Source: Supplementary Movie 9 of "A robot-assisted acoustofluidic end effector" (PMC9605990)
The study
The authors bond a piezo transducer to a pulled glass capillary with a tip a few micrometres wide, mount it on a robotic arm, and test what the ultrasound-driven capillary does to liquids, particles and zebrafish.

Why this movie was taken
It tests the device on a millimetre-sized animal. The opening view shows an anaesthetised wild-type (WIK) zebrafish, 120 h post-fertilisation, with an air-filled swim bladder, and the glass capillary nearby in liquid. Imaging is greyscale on an inverted microscope, with no fluorescent marker. Acoustics are switched on and later off; the matching figure gives 80 kHz and 20 V peak to peak. The movie ends with two side-by-side panels, each with the capillary tip labelled; these are probably the embryos without swim bladders that the text also mentions, but the panels do not say so. No clock or scale bar is seen in the first and last frames, and the frame interval is not stated.

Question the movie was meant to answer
What, if anything, does the animal do when the nearby capillary is driven and when the drive stops, and which part of the body is involved?

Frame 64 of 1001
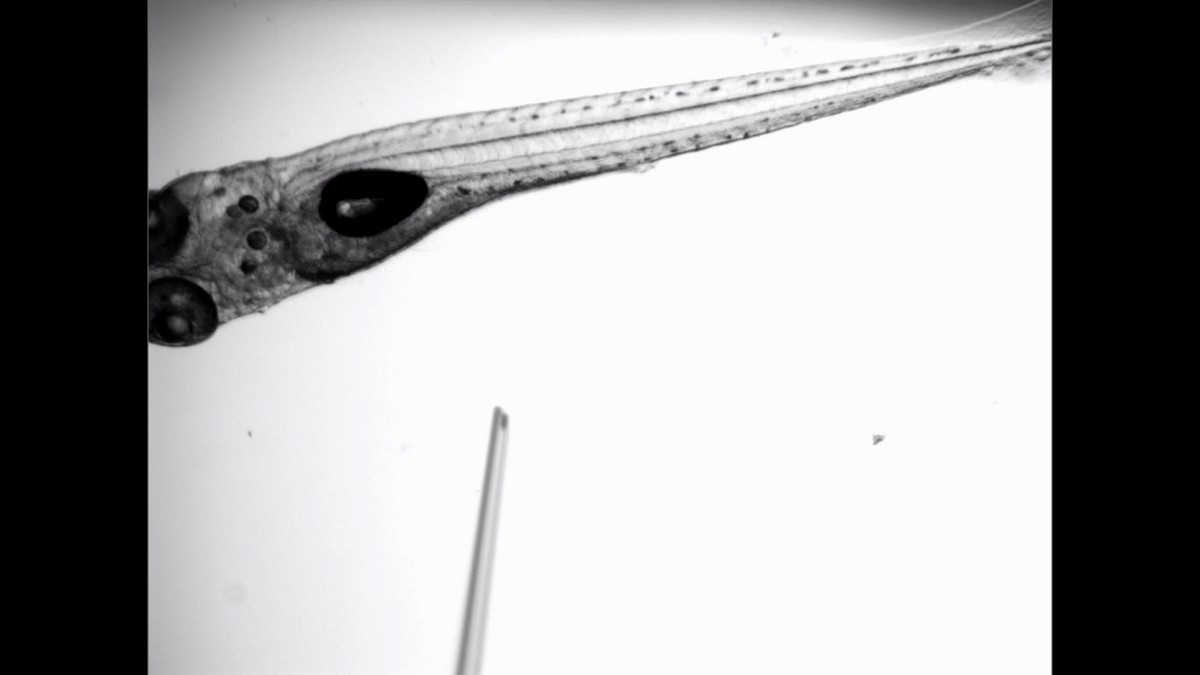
An anaesthetised five-day-old zebrafish larva lies in liquid with its gas-filled swim bladder intact, about two bladder lengths from the capillary tip. The bladder stands out as a sharply bounded, nearly black oval in the anterior trunk, because gas refracts light strongly away from the surrounding tissue; its small bright centre is transmitted light. Zebrafish larvae typically first fill this organ by gulping surface air, which passes down the pneumatic duct, and use it for buoyancy.

Both eyes are in view, and the paired dark discs behind them are probably the otoliths, the dense stones that load the hair cells of the inner ears. Behind the bladder, the notochord stiffens a trunk of segmented swimming muscle, with melanophores dotted along its dorsal and ventral edges.

Gas is far more compressible than tissue, so sound should act on the bladder more strongly than on the rest of the body. The experiment asks whether that makes it a handle by which the driven capillary can move the larva. Anaesthesia should suppress active swimming, so whole-body translation without tail bending would favour a passive force; a tail beat would suggest a neural response.

The trunk is straight, with no bend typical of an escape. One frame cannot show whether the larva is moving or the drive is on.

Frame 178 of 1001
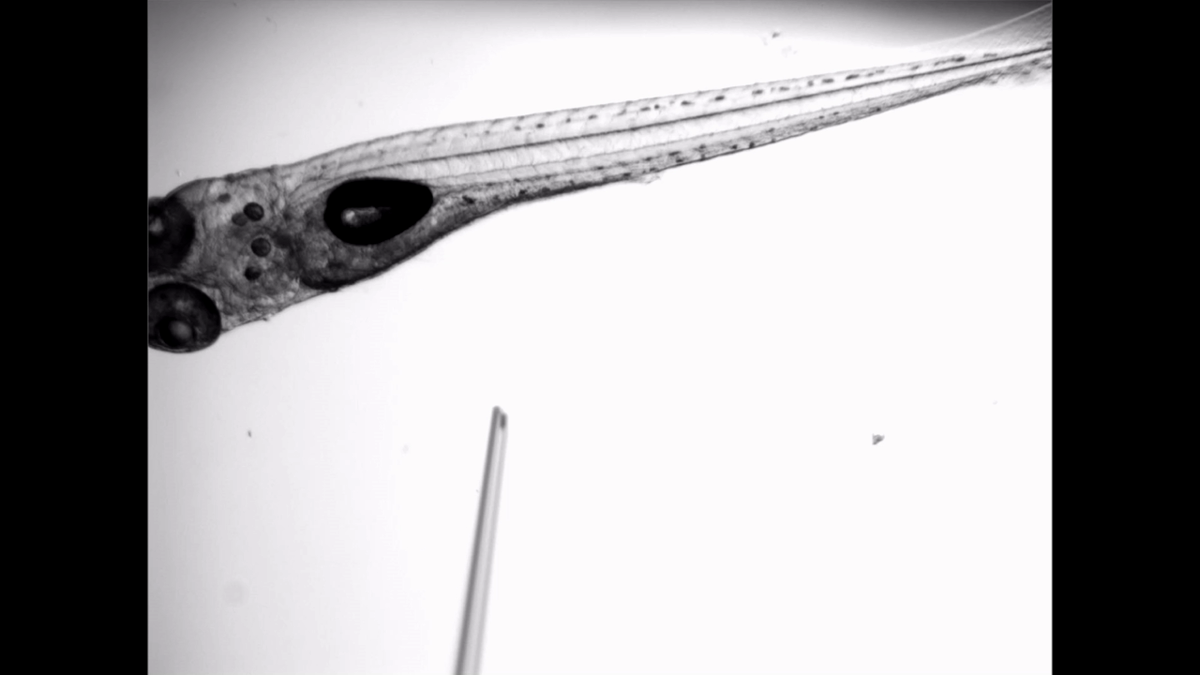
The larva has begun to move as one piece toward the capillary, probably because sound is pulling on its gas-filled bladder. It holds still first, although the early part of the interval is one repeated image, so the live evidence for stillness is a few images long. Motion then starts between one image and the next, with no gradual build-up, and by the end the larva has shifted about a tenth of a bladder length. That abrupt start is what a force being switched on would produce. The bladder's path points almost directly at the capillary tip. Eyes, otoliths, bladder and trunk shift together by similar amounts, while nearby particles stay put, so this is not stage drift.

The trunk stays straight, with no tail beat or escape bend, which favours a passive force over swimming. The likely origin is acoustic radiation force: the compressible gas scatters sound strongly, and its attachment to surrounding tissue would carry the body along. The bladder keeps its outline, but oscillation at 80 kHz would be too fast to see here.

Flow drawn toward the tip remains possible, since the still particles may be stuck to the dish. The frames do not mark drive onset, so linking the movement to it is an inference.

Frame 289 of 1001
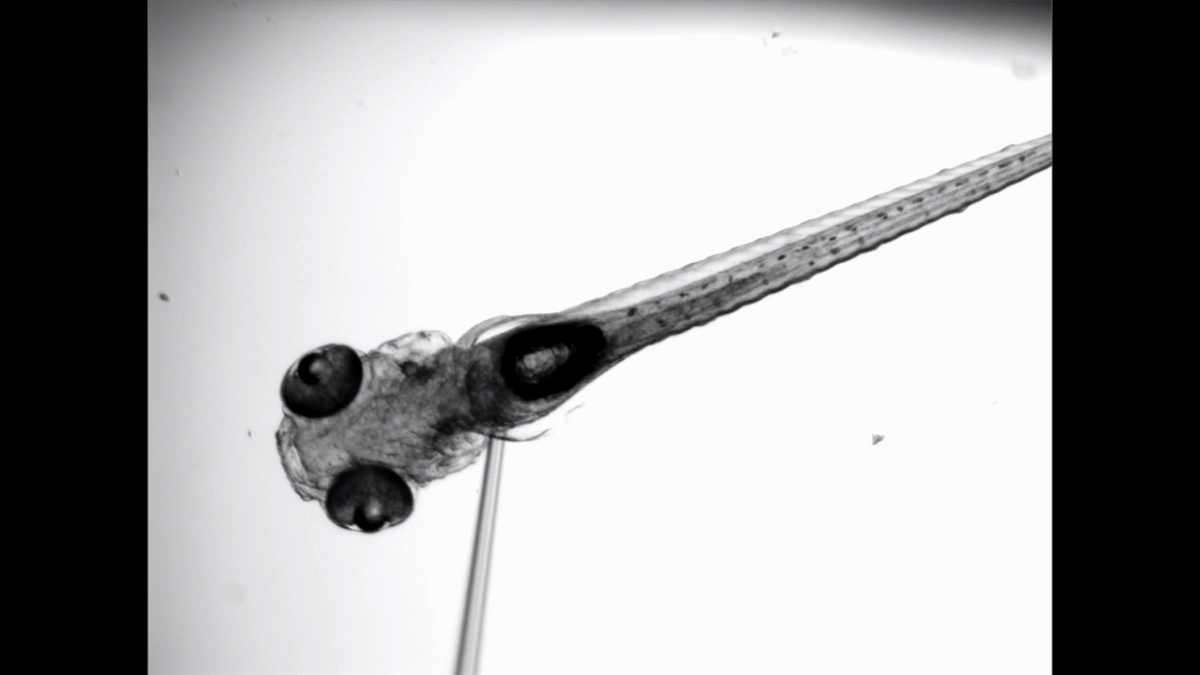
The larva is pulled onto the capillary and rolls about its long axis as it arrives. Its bladder creeps toward the tip, moving about five times further per image once the gap has roughly halved, then covers about half of its path in two quick steps. That acceleration fits a radiation force on the bladder's gas that grows steeply as the gap closes, though streaming near the tip could also contribute. The bladder's path aims nearly at the tip at first but bends well off that line before the body swings tailward over the glass, so a simple central pull on the bladder is not the whole account. Debris to either side is not swept along, which argues against a broad current, unless it is stuck to the dish.

The eyes slide over one another until the head is in profile, then separate to opposite sides with the pectoral fins spread, so the body has turned to a dorsal or ventral view. A force on the off-centre bladder would probably twist the body this way; streaming drag is another candidate, since it can spin anaesthetised larvae (PMC7892888). Tricaine, the usual anaesthetic, abolishes the larval righting reflex (PMC8996001), so an anaesthetised fish would be poorly able to right itself. The trunk stays straight, with no tail beat seen, still favouring passive capture.

The bladder now sits beside the tip, which is hidden under the body; contact cannot be judged in projection.

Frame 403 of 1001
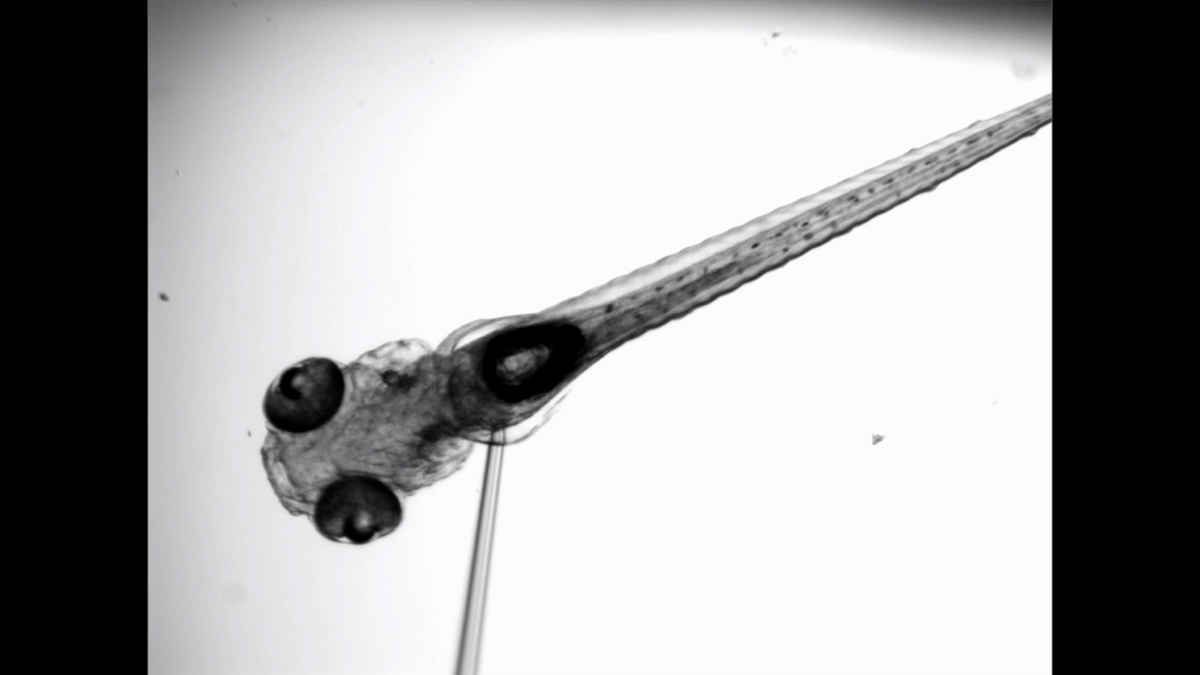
The larva has been captured but not yet brought to rest: it rocks to and fro beside the capillary before settling. Bladder and eyes shift together along the body axis, reversing many times over about a quarter of a bladder length at most, and the swings shrink to well under a tenth by the end. The head and bladder move by almost equal amounts, so the body slides as a rigid piece. Nearby debris stays still, so the dish is not what moves. Over the same time the trunk also pivots by about three degrees, mostly early on.

The trunk rolls slightly back and forth about its long axis, as its melanophore rows drift across the flank and return. The trunk stays straight, with no visible tail beat, and the pectoral fins keep much the same spread at both ends of a swing, so active swimming remains unlikely. A passive larva this small should be slowed quickly by the water, so repeated reversals probably need a continuing push. Streaming or an uneven acoustic force could supply it; the glass itself also sways a little, so vibration of its mount could contribute. The images are too sparse to give the true rhythm.

The bladder keeps its size and outline, with no sign of gas loss. Staying near the tip fits a loose acoustic hold, but does not prove it.

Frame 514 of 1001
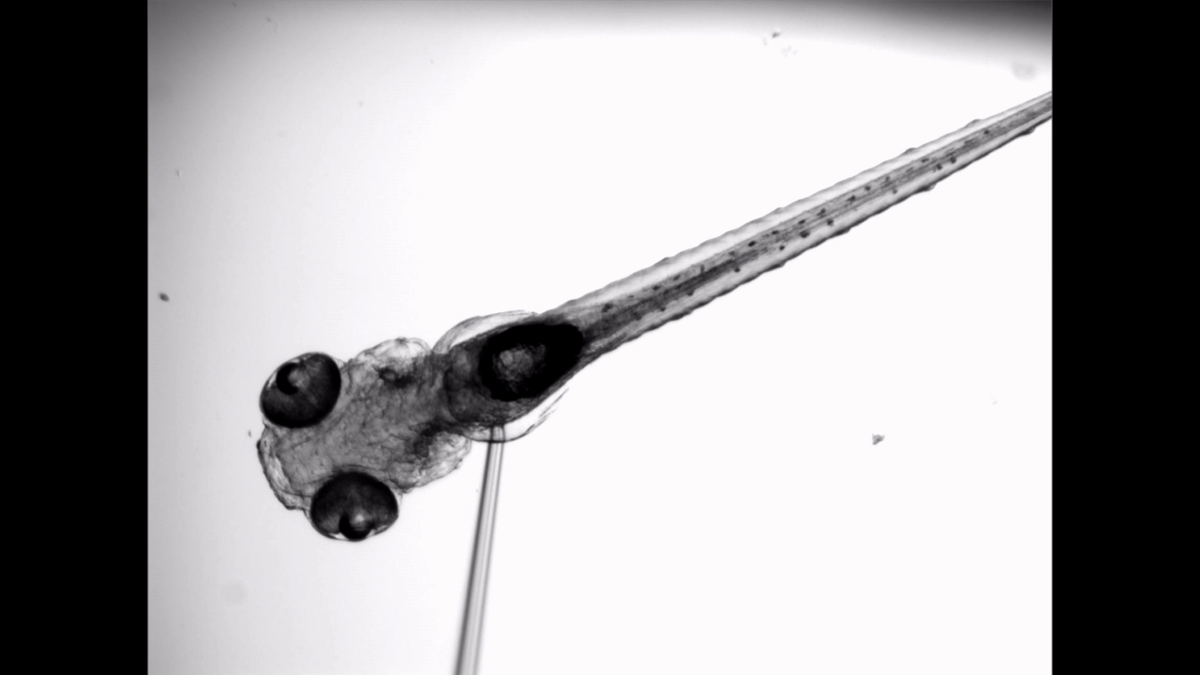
The larva stays beside the capillary, its to-and-fro rocking dies away, and late on its trunk rolls slightly about its long axis. The rocking is already small, under a tenth of a bladder length, and becomes barely detectable at about the time the roll begins. The melanophores end up along both sides of the axial midline, and the pale margins of the tail become more even, so the trunk now faces the objective more squarely. Unlike the earlier rocking, this roll has not reversed by the end. Compared with the start, the eyes end about a twentieth of a bladder length away, partly headward, and the bladder has moved even less.

Upright posture in larval fish generally depends on vestibular correction, which anaesthesia should weaken, so small torques from buoyancy, glass contact or sound could probably roll the body. Head and skin detail also sharpens, suggesting a slight change in height, although refocusing could do the same.

The bladder keeps its outline; its dimmer centre probably reflects changed tilt or focus rather than gas loss. No tail beat or escape bend appears. Fading of the rocking could mean a weaker drive or a body that has settled against the glass, so the hold could still be acoustic trapping, adhesion or simple rest.

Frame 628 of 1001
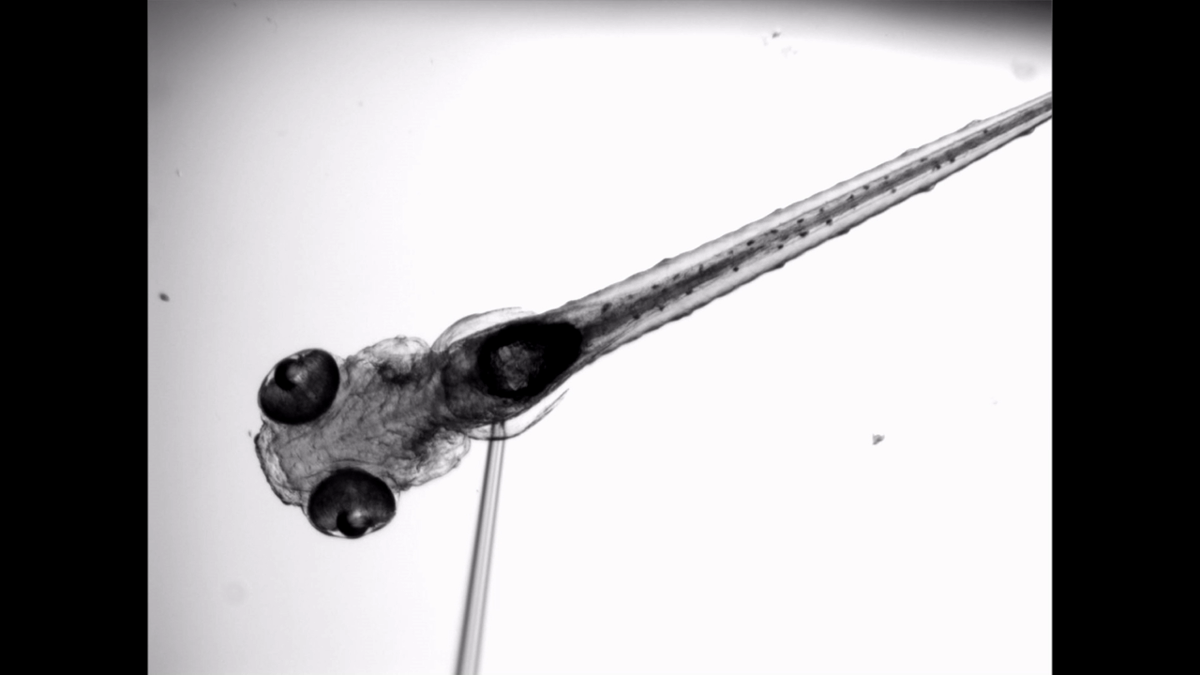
The larva stays beside the capillary, still passive and held around its bladder. The bladder barely moves, while both eyes drift together by only about a twentieth of a bladder length and the head turns very slightly around it. The trunk's roll also continues slightly in the same direction: its dark axial band now lies more centrally between the pale margins. So the earlier roll has not reversed, and the body is probably still easing toward a stable resting attitude under small torques from buoyancy, contact or sound.

The trunk remains straight, the pectoral fins stay spread, and the eyes keep their orientation in the head. No swimming or righting movement is visible, as expected under anaesthesia. The bladder's unchanged outline gives no sign of gas loss.

No release has occurred. If the drive has already stopped, the larva does not drift back; if it is still on, trapping could explain the hold. These frames cannot tell which.

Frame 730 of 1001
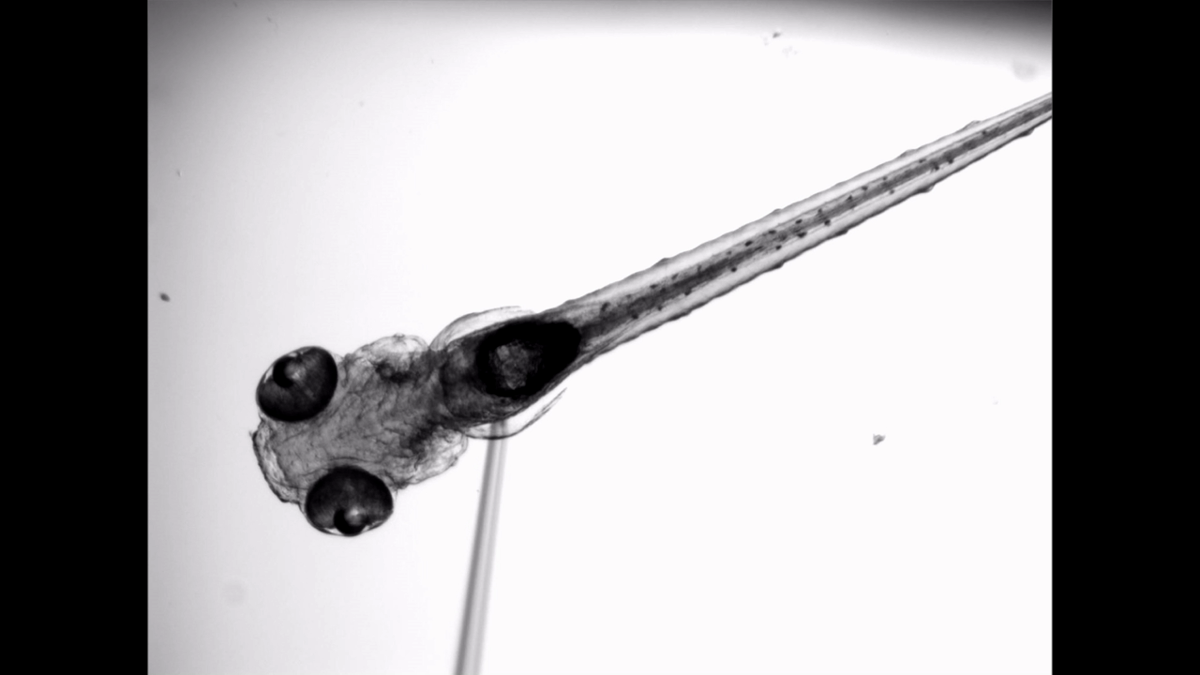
The larva remains passive beside the capillary, with only a residual drift of about two hundredths of a bladder length. Its eyes and snout creep sideways, away from the capillary shaft's side, rather than along the body, and the bladder moves about half as far, while the trunk keeps its line and the melanophores keep their places along it. The earlier roll has therefore stopped, suggesting that the body has found a resting attitude in which the small torques on it nearly balance.

The capillary shaft wavers in and out of focus from image to image and ends blurred, while the larva's skin and pigment stay equally sharp, so the glass is probably shifting slightly in height relative to the animal. The larva does not visibly follow these shifts. That weakly argues against firm adhesion to the glass, but cannot separate a loose acoustic hold from simple rest.

There is still no tail beat, righting movement or release, and the bladder's steady outline gives no sign of gas loss.

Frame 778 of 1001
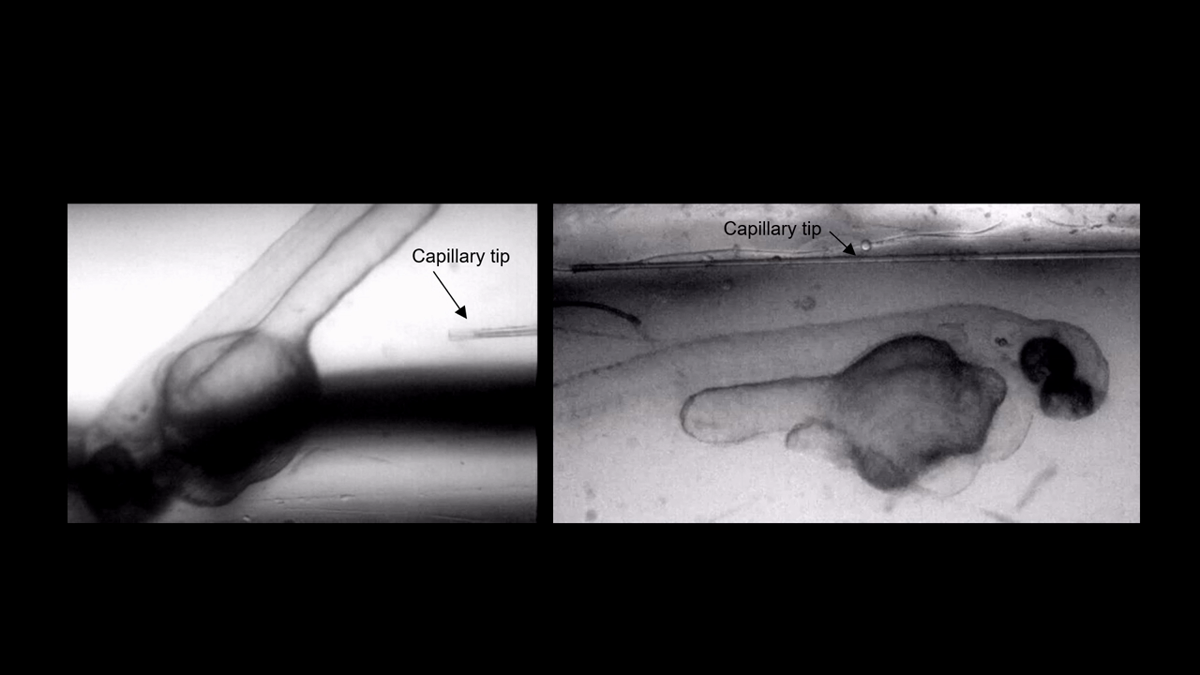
The larva is now free of the capillary, which argues against firm adhesion between them. It moves away from the exposed tip by about four fifths of a bladder length, but particles on either side shift almost equally while the glass stays put. The dish was therefore probably moved, carrying the resting larva with it, so this is not swimming or acoustic repulsion. The larva does not follow the tip, as expected if the drive is off; the movie's legend says release follows switch-off, though no label in the frames marks it. Once clear of the glass, the trunk slowly rolls back through roughly half of the roll it had held at the capillary. That passive return suggests that contact with the glass or the acoustic force had been holding the body tilted. No tail beat is visible, and the bladder keeps its outline.

The movie then cuts to two other embryos, probably the controls without swim bladders. Each still carries a large yolk, and neither shows a distinct gas-filled bladder; the dark band in one panel extends beyond the body, so it is not bladder gas. Yolk is much less compressible than gas and should feel a weaker acoustic force. A single frame cannot yet show whether either embryo responds.

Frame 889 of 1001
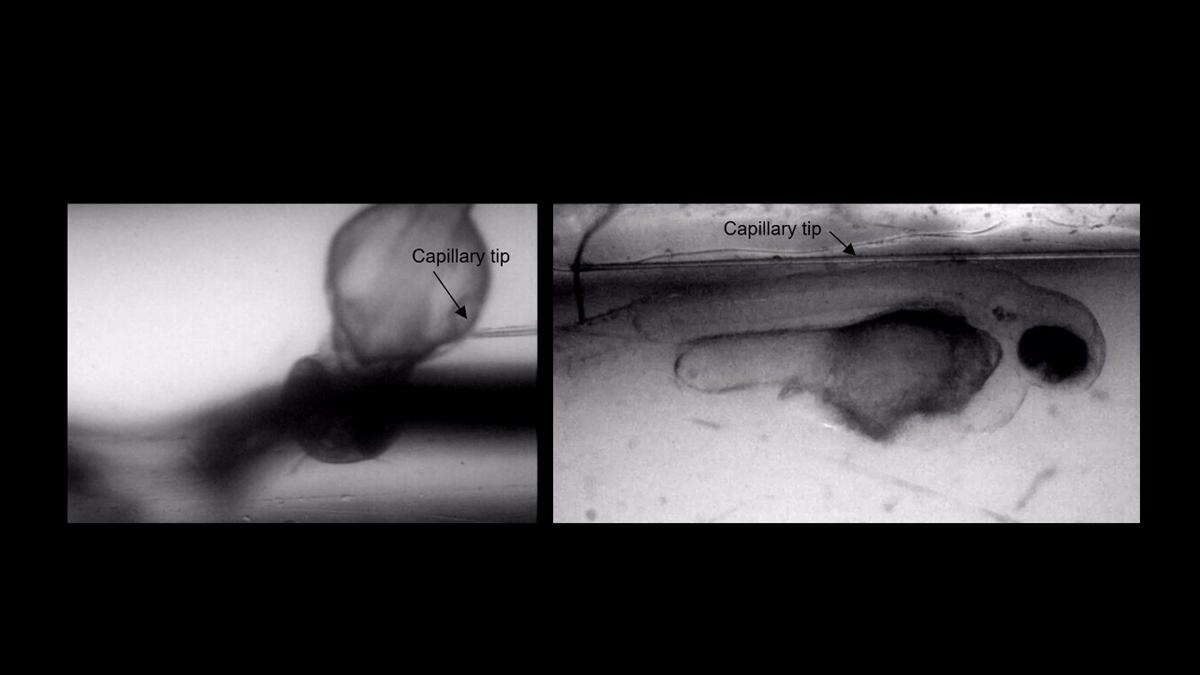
Both embryos move toward their capillaries and roll, although neither shows a swim bladder, so approach alone may not require bladder gas. Both are already moving in their first images, so no resting baseline or drive onset is shown. One travels tail-first by more than a yolk width, gaining a little speed and then slowing as its yolk comes to overlap the capillary end. Its footage stops there, while the head is still moving; the same image is then held, so the stillness that follows is not a capture. Its eye and otoliths change position as the head turns. The other rolls and drifts sideways at the same time: its two eyes come to overlap in profile as its back nears the capillary shaft, its yolk having shifted by about a quarter of its width.

Tissue and yolk contrast only weakly with water acoustically, so streaming is a plausible cause, with body-wide radiation force also possible; in another device, streaming drag turned anaesthetised larvae (PMC7892888). Debris in both panels stays put, so the stage was not simply moved. The blurred dark shape beyond the first embryo's head stays fixed as the head leaves it, so it is probably background and gives no sign of pushing. A hair-like strand shifts near the second's tail, so a local current or tug remains possible there.

No tail beat is visible, which favours passive movement. The drive state is unmarked, so these approaches weaken, but do not rule out, the earlier view that the bladder is the main handle.

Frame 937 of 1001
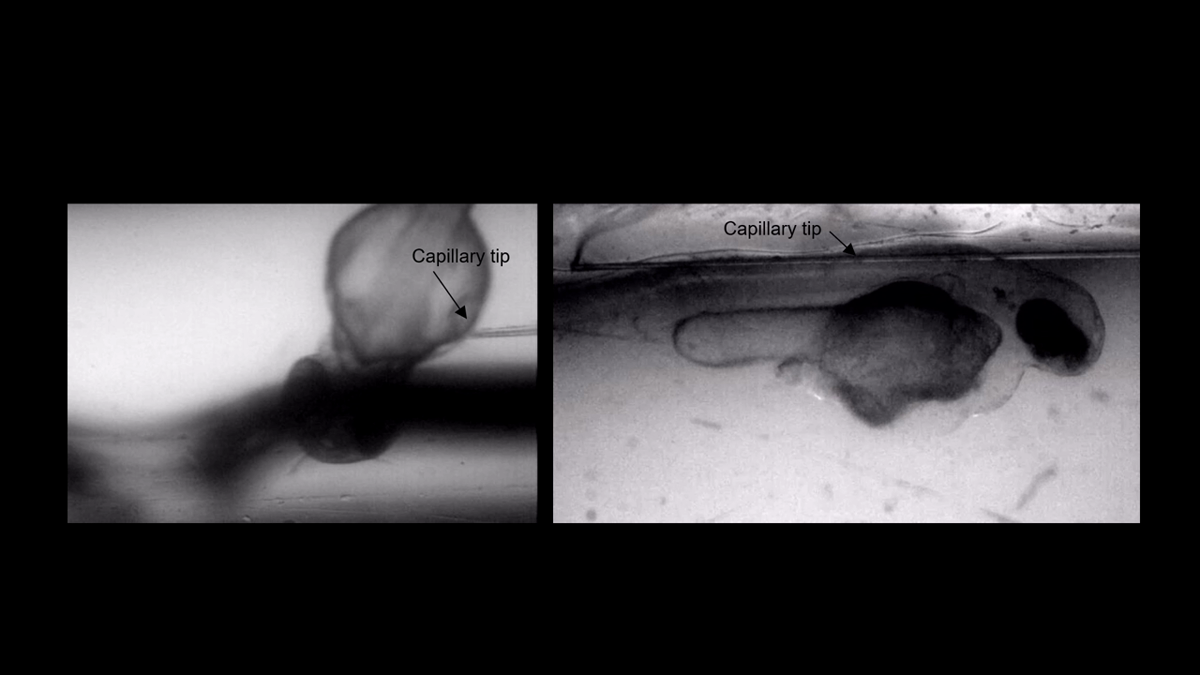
Only one embryo can still be followed: it keeps moving and rolls out of profile, while the other panel is a held image and says nothing about whether that animal stays at its capillary. The moving embryo's yolk shifts toward the shaft by about a tenth of its width, slowly at first and more clearly from mid-interval. Its two eyes then start to part into an oblique pair, and a thin loop, probably a pectoral fin, emerges above the yolk. The back of its head passes across the glass line in projection, so the body must lie above or below the shaft rather than being stopped by it.

The debris below the embryo stays put, which rules out stage drift and argues against a broad current. The strand near its tail changes position early, before most of the roll, so a local flow or a mechanical tug is possible. The trunk shows no beat, favouring passive movement. With no visible gas, this weak, uneven response probably reflects local streaming, contact or imbalance; drive state remains unmarked. The embryo has not settled by the last live image, so neither capture nor release is shown.

